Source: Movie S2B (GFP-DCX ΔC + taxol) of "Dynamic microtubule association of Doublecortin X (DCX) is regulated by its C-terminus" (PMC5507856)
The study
The authors use fluorescence recovery after photobleaching (FRAP) in living cultured COS-1 cells, which have no endogenous DCX, to measure how DCX exchanges on microtubules, and test the part played by its unstructured C-terminal region.

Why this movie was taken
It is one of a set comparing full-length and truncated DCX, untreated or with drugs that alter microtubules. Cells transiently express GFP-DCX ΔC (residues 1-275, lacking the C-terminus; green) and were given taxol (10 µM, 1 h), used to stabilise microtubules. Single-panel confocal view, 63x objective. In the protocol, ten prebleach images are taken, a small region containing microtubule structures is bleached (1 s, full laser power), then images are taken every 3 s for 60 s. The file has 60 frames, so its exact frame timing is unsure. The first and last frames show no clock, scale bar or mark for the bleached region.

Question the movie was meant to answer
After a small area is bleached in a taxol-treated cell, does the GFP-DCX ΔC signal there return, and if so how fast and how completely?

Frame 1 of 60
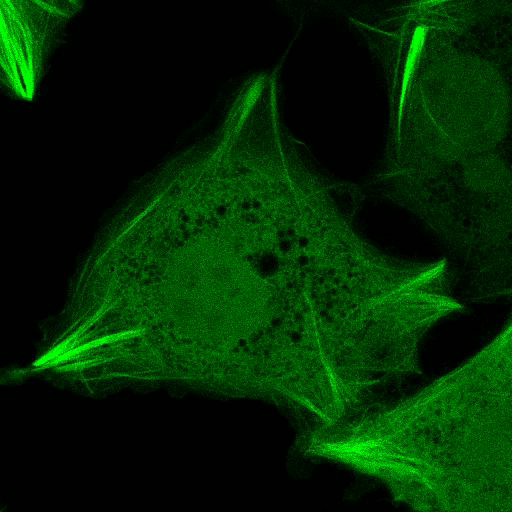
GFP-DCX ΔC in these COS-1 cells is split between a large diffuse pool and long, filament-bound bundles. DCX normally binds in the grooves between protofilaments through its two DC domains, stabilising and bundling microtubules. This truncation keeps those domains but lacks the C-terminal tail. COS-1 cells have no endogenous DCX, so only the tagged protein is seen. Bleaching will test turnover: bound molecules that exchange freely with the soluble pool should restore the signal, whereas tightly held ones should leave a lasting gap.

In the central cell, soluble protein fills the cytoplasm and also the nucleus, while dark round vesicles or droplets exclude it. The brightest structures are straight, tapering bundles converging on the cell's corners, with finer fibres along its edges, rather than a network radiating from beside the nucleus. They are probably microtubules gathered by taxol and DCX, although they resemble stress fibres and nothing labels tubulin or actin here. In the same series, nocodazole-treated cells show only diffuse GFP-DCX, which stress fibres would not explain, and an untreated ΔC cell has a fine, curving meshwork as well as edge bundles. Taxol builds dense microtubule bundles in other interphase cells (PMC12863304). It also strips much DCX from microtubules (PMC7726794), so it may have enlarged the soluble pool. No bundle has a gap, so this is the prebleach state.

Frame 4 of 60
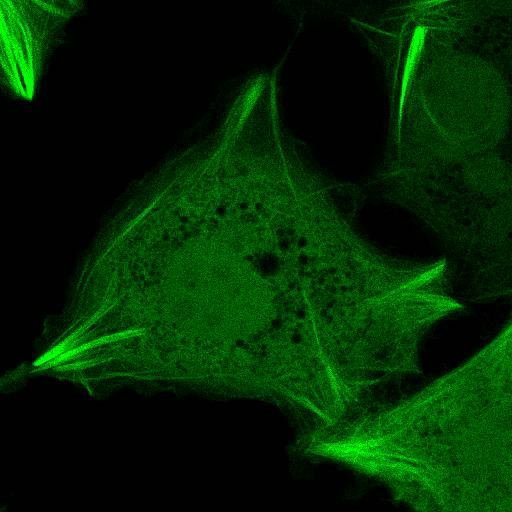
GFP-DCX ΔC has just been bleached in the middle of the lower-left corner bundle, so the turnover test begins here. Between frames 3 and 4 this stretch of bundle loses about 20% of its signal, nearly 30% at its centre, while the same cell's other corner bundles keep theirs. The loss is shallow and shades off along the bundle instead of leaving a sharp gap, and cytoplasm beside it dims by a similar fraction. Soluble molecules probably mixed in and out during the bleach, and some bound ones may already have been replaced, so the true bleach was likely deeper. The bundle keeps its outline, so its molecules were darkened without breaking the scaffold.

The same step brings an abrupt change elsewhere: vesicles or droplets near the nucleus shift relative to one another after hardly moving over the first three frames, the thin margin beneath the bleached bundle draws back, and a small spike there stands out. A pause for the bleach would allow ordinary movement to build up, and a slight focus change may add to it, so neither implies a response to the laser.

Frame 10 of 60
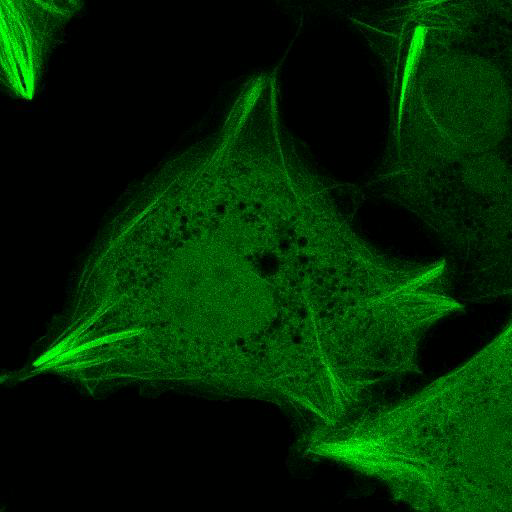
GFP-DCX ΔC is refilling the bleached stretch quickly. Relative to the rest of the cell, its signal rises from about 80% of the prebleach level at frame 4 to 89% at frame 5, 91% at frame 6 and about 94% at frame 10. Half of the loss is therefore regained within about two frames. The first jump probably owes much to soluble protein diffusing in. The slower rise that follows is also present after the surrounding cytoplasm is subtracted from the bundle, which is what exchange of bound molecules with fresh ones would produce. Unbleached corner bundles stay nearly level, and the rest of the cell loses only 1-2% to imaging, so the return is local and real.

The cytoplasm around this scaffold stays mobile. Small vesicles or droplets beside the nucleus jostle and regroup over short distances, without obvious long directed runs, while the largest one stays put. Fine edge fibres become a few percent fainter, which imaging loss and slight bending out of the optical section can explain without DCX release.

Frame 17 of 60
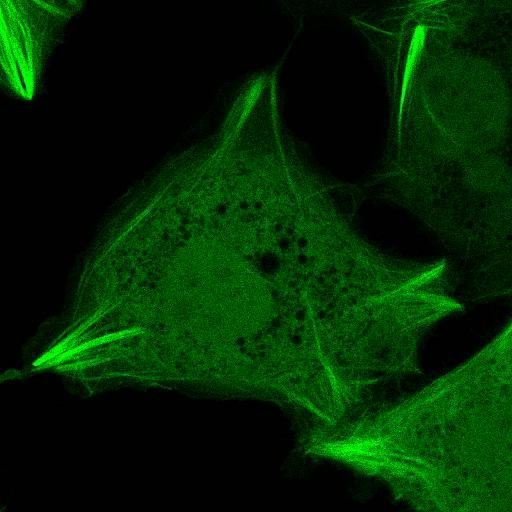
GFP-DCX ΔC keeps returning to the bleached bundle, now more slowly. Its signal climbs from about 94% to 97-98% of the prebleach level, relative to the rest of the cell, between frames 10 and 17. Soluble protein should have equilibrated across so small a patch by now, so this slow phase probably reflects bound molecules leaving and being replaced from the surrounding pool. The bundle keeps its shape and place while this happens, so protein is turning over on a scaffold that itself persists.

The thin cell edge is active around that scaffold. A faint, scalloped margin spreads beyond the upper side of the bleached bundle's tip from about frame 12, and the thread outside the tip has bent. This is probably actin-driven edge remodelling, with soluble protein filling the new margin. Vesicles or droplets beside the nucleus shift by about their own width and regroup, while the largest stays put, which fits confined jostling in crowded cytoplasm better than sustained motor transport.

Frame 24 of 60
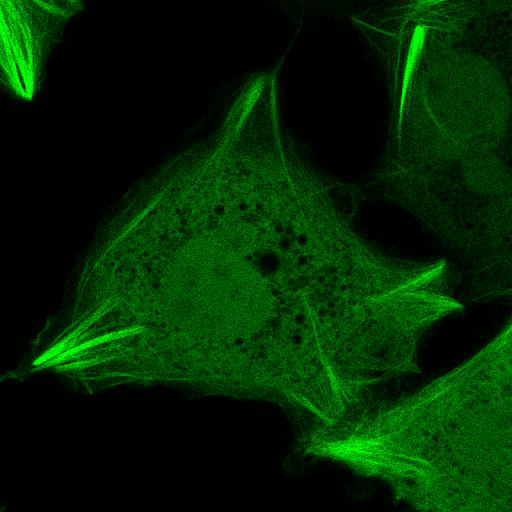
GFP-DCX ΔC recovery is flattening out near completion. The bleached bundle reaches about 98-99% of its prebleach level, relative to the rest of the cell, by frames 20-24, roughly nine tenths of what it lost. Most molecules in this stretch, bound ones included, are therefore exchangeable. The long-lived thing is the scaffold, whose outline has not changed, while the protein on it comes and goes.

The cell edge keeps remodelling around that anchor. Beside the lower-left bundle tip, the faint margin spreads until about frame 20, then gives way to a narrow, brighter fold by frame 24, and the thread outside the tip looks thinner. The thin lamella has probably drawn back or ruffled upward through actin activity, with GFP-DCX ΔC simply filling its cytoplasm. Next to the nucleus, small vesicles or droplets still shift locally while the largest stays put, supporting confined jostling.

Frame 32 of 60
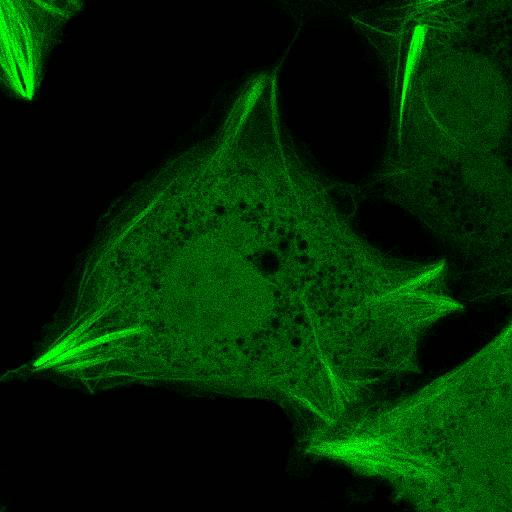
GFP-DCX ΔC on the bleached bundle has now returned to its prebleach level once the cell's small overall imaging loss is allowed for. It stands at 99-100% over frames 28-32, and no dark stretch remains. Little of the signal, at this resolution, belongs to molecules held too tightly to exchange.

The cell edge is cycling. Beside the lower-left bundle tip, the narrow fold disappears by about frame 27 and the faint margin there is back to roughly the width it had soon after the bleach, while a small fringe now stands out along the upper-left edge. This favours reversible ruffling over a lasting withdrawal, probably driven by local actin assembly and collapse, with the anchored bundle unaffected.

Near the nucleus, small vesicles or droplets regroup by roughly their own width around the nearly stationary large one, again without directed runs. Motion this limited says little about whether taxol has altered transport.

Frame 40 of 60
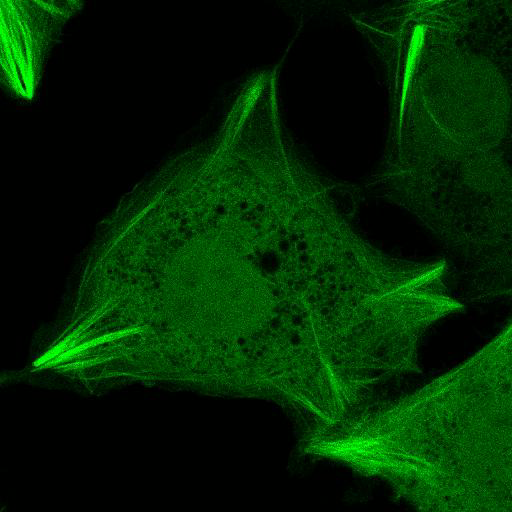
GFP-DCX ΔC on the bleached bundle holds its recovered level, about 100% of prebleach relative to the rest of the cell, and so do the unbleached corner bundles to within a few percent. Binding and release are back in balance with fluorescent molecules, so exchange presumably continues but can no longer be seen.

Remodelling continues at the thin cell margin. The fringe along the upper-left edge now extends further up the cell side as a fine, scalloped line, probably actin-driven ruffling outlined by soluble protein. The faint margin beneath the lower-left bundle spreads outward, and the thread outside its tip has become broader and fainter, perhaps by flattening or leaving the optical section, while the bundle itself stays anchored.

Around the nucleus, small vesicles or droplets again shift only locally and the largest hardly moves.

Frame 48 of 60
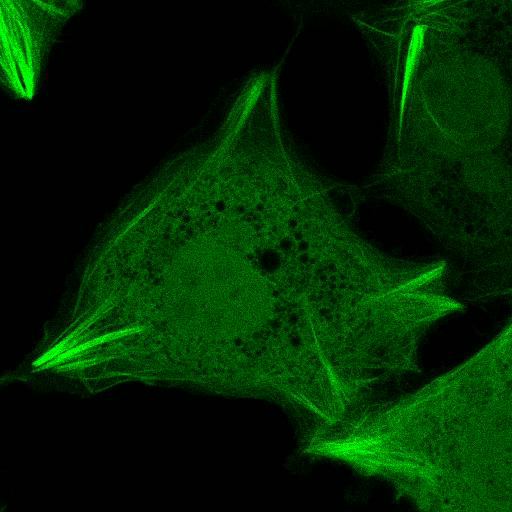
GFP-DCX ΔC on the bleached bundle stays at its plateau, within 1-2% of the prebleach level relative to the rest of the cell. The corner bundles keep their outlines, so nothing suggests that the laser damaged the filaments or that bound protein is being lost.

The edge goes on changing. The scalloped upper-left fringe has largely smoothed away, supporting transient ruffling. The margin beneath the lower-left bundle has widened further and is more sharply outlined, while the thread outside the tip has narrowed again. The lamella is probably advancing on one side of this anchored corner while it folds on another.

Beside the nucleus, small vesicles or droplets still shift by about their own width around the nearly stationary large one. None makes a sustained run.

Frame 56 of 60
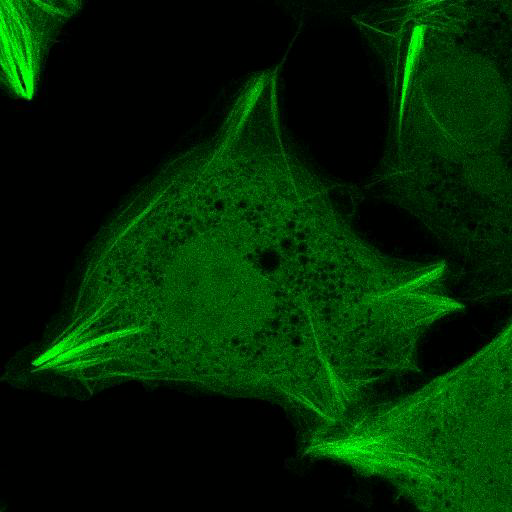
GFP-DCX ΔC remains at its recovered plateau on the bleached bundle, about 99% of prebleach relative to the rest of the cell, so the return that began just after the bleach has lasted.

The thin edge changes most. From about frame 50 a faint, broad skirt spreads around the lower-left bundle tip and along its lower side, engulfing the narrow thread, and by frame 56 it reaches well beyond the tip. The cell has probably flattened or re-extended a ruffled lamella by actin assembly, with soluble protein filling it, while the anchored bundle stays put.

The curved fibre beside the upper-right neighbour's nucleus is somewhat fainter while that nucleus keeps its brightness, so the thin fibre has probably tilted or bent out of the optical section; I do not read this as DCX release. Small vesicles or droplets still jostle near the nucleus and the largest hardly moves.

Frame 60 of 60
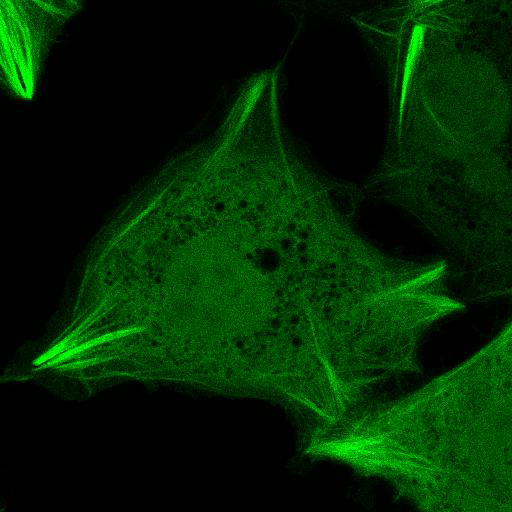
GFP-DCX ΔC ends the movie with the bleached bundle indistinguishable from its prebleach state, apart from the cell's overall imaging loss of about 4%. Protein exchanged on a scaffold that kept its outline throughout, so the durable bundle is made of, or coated by, molecules that swap with the soluble pool. Taxol's own effect cannot be judged from this one cell, and the filaments remain identified only by inference.

The thin edge starts to turn over once more. The skirt around the lower-left bundle tip is widest at about frame 57, then shrinks slightly, and the thread running through it becomes brighter by frames 59-60. Its faint lobes still flank the bundle at the end, so it has begun to fold or thicken along the thread but has not collapsed. This is probably actin-driven, although focus may contribute.

Beside the nucleus, small vesicles or droplets still jostle around the nearly stationary large one, without directed runs.

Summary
GFP-DCX ΔC in these taxol-treated COS-1 cells occupies two pools: a soluble pool throughout cytoplasm and nucleus, and a filament-bound pool concentrated in straight, tapering bundles at cell corners. Between frames 3 and 4 the middle of the lower-left corner bundle is bleached, losing about 20% of its signal (nearly 30% at its centre). The signal returns at once, quickly at first and then more slowly, and is back to its prebleach level by about frames 28-32. The bundle keeps its outline and position throughout, so protein turns over on a lasting scaffold.

The thin cell edge is lively beside that scaffold. Near the bleached bundle's tip, a faint margin spreads at frames 12-20, folds by 24 and is narrow again by 28-32. The margin beneath the bundle widens from about 36, and a broad skirt spreads beyond the tip from about 50 to 57 and then shrinks slightly. An upper-left fringe stands out at frames 32-40 and has smoothed by 48. Actin-driven ruffling probably explains this, although focus contributes. Small vesicles or droplets beside the nucleus jostle around a nearly stationary large one.

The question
Yes, the signal returns, fast and almost completely. Relative to the rest of the cell, the bleached stretch goes from about 80% at frame 4 to 89% at frame 5, 91% at 6, 94% at 10, 97-98% at 17 and 98-99% at 24, then averages 100% (within about 1%) over frames 30-60. Half of the loss is regained within about two frames: some 6 s at 3 s per frame, or 2 s if the 57 postbleach frames span the stated 60 s, since the file shows three prebleach images, not ten, and no clock. Roughly two fifths of the recovery is nearly over by the next frame, and the remainder has a half-time of about six frames. After local cytoplasm is subtracted, the bundle's own signal also returns to within a few percent, so bound protein exchanges too. The innermost spot levels off some 7% low, which could be a small tightly held fraction or a slight shift of the bundle.

The loss was shallow, so soluble protein contributes and the fast phase is not a residence time. One untreated ΔC cell in the series recovers to about 95%, and diffuse protein in a nocodazole-treated ΔC cell refills about as fast at first as this bundle does. With one cell each, bleached in different places, these do not establish an effect of taxol.

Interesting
First, the bright bundles look like stress fibres but are probably microtubules. In the same series, GFP-DCX is diffuse in nocodazole-treated cells, both ΔC and full-length, while full-length DCX with taxol shows similar corner bundles. I am fairly confident that the filaments depend on microtubules; actin may still run alongside. Co-imaging tubulin, F-actin and paxillin, then applying latrunculin, would test this.

Second, turnover is nearly complete although the bundles look static. DCX lacking its C-terminus may bind only briefly; in vitro, removing the tail slightly reduced DCX cooperativity on taxol microtubules (PMC9122500), and taxol strips much DCX from straight microtubules in cells (PMC7726794). Which matters here is unknown. Many bleached cells per condition, with full-length DCX on taxol bundles and a deeper bleach of a thin strip, would separate them.

Third, the nucleus carries a diffuse signal about as strong as nearby cytoplasm. The fusion may enter by slow diffusion or import, or free GFP may be cleaved from it. The signal is clear, its cause unknown. Western blotting, GFP alone and nuclear photobleaching would help.

Fourth, the edge folds and spreads repeatedly beside a bundle tip that stays put, suggesting that local ruffling is uncoupled from the anchored scaffold. I am fairly sure of the edge changes, less sure they are all ruffling. Z-stacks with membrane and actin markers, and Arp2/3 or Rac inhibition, would test this.

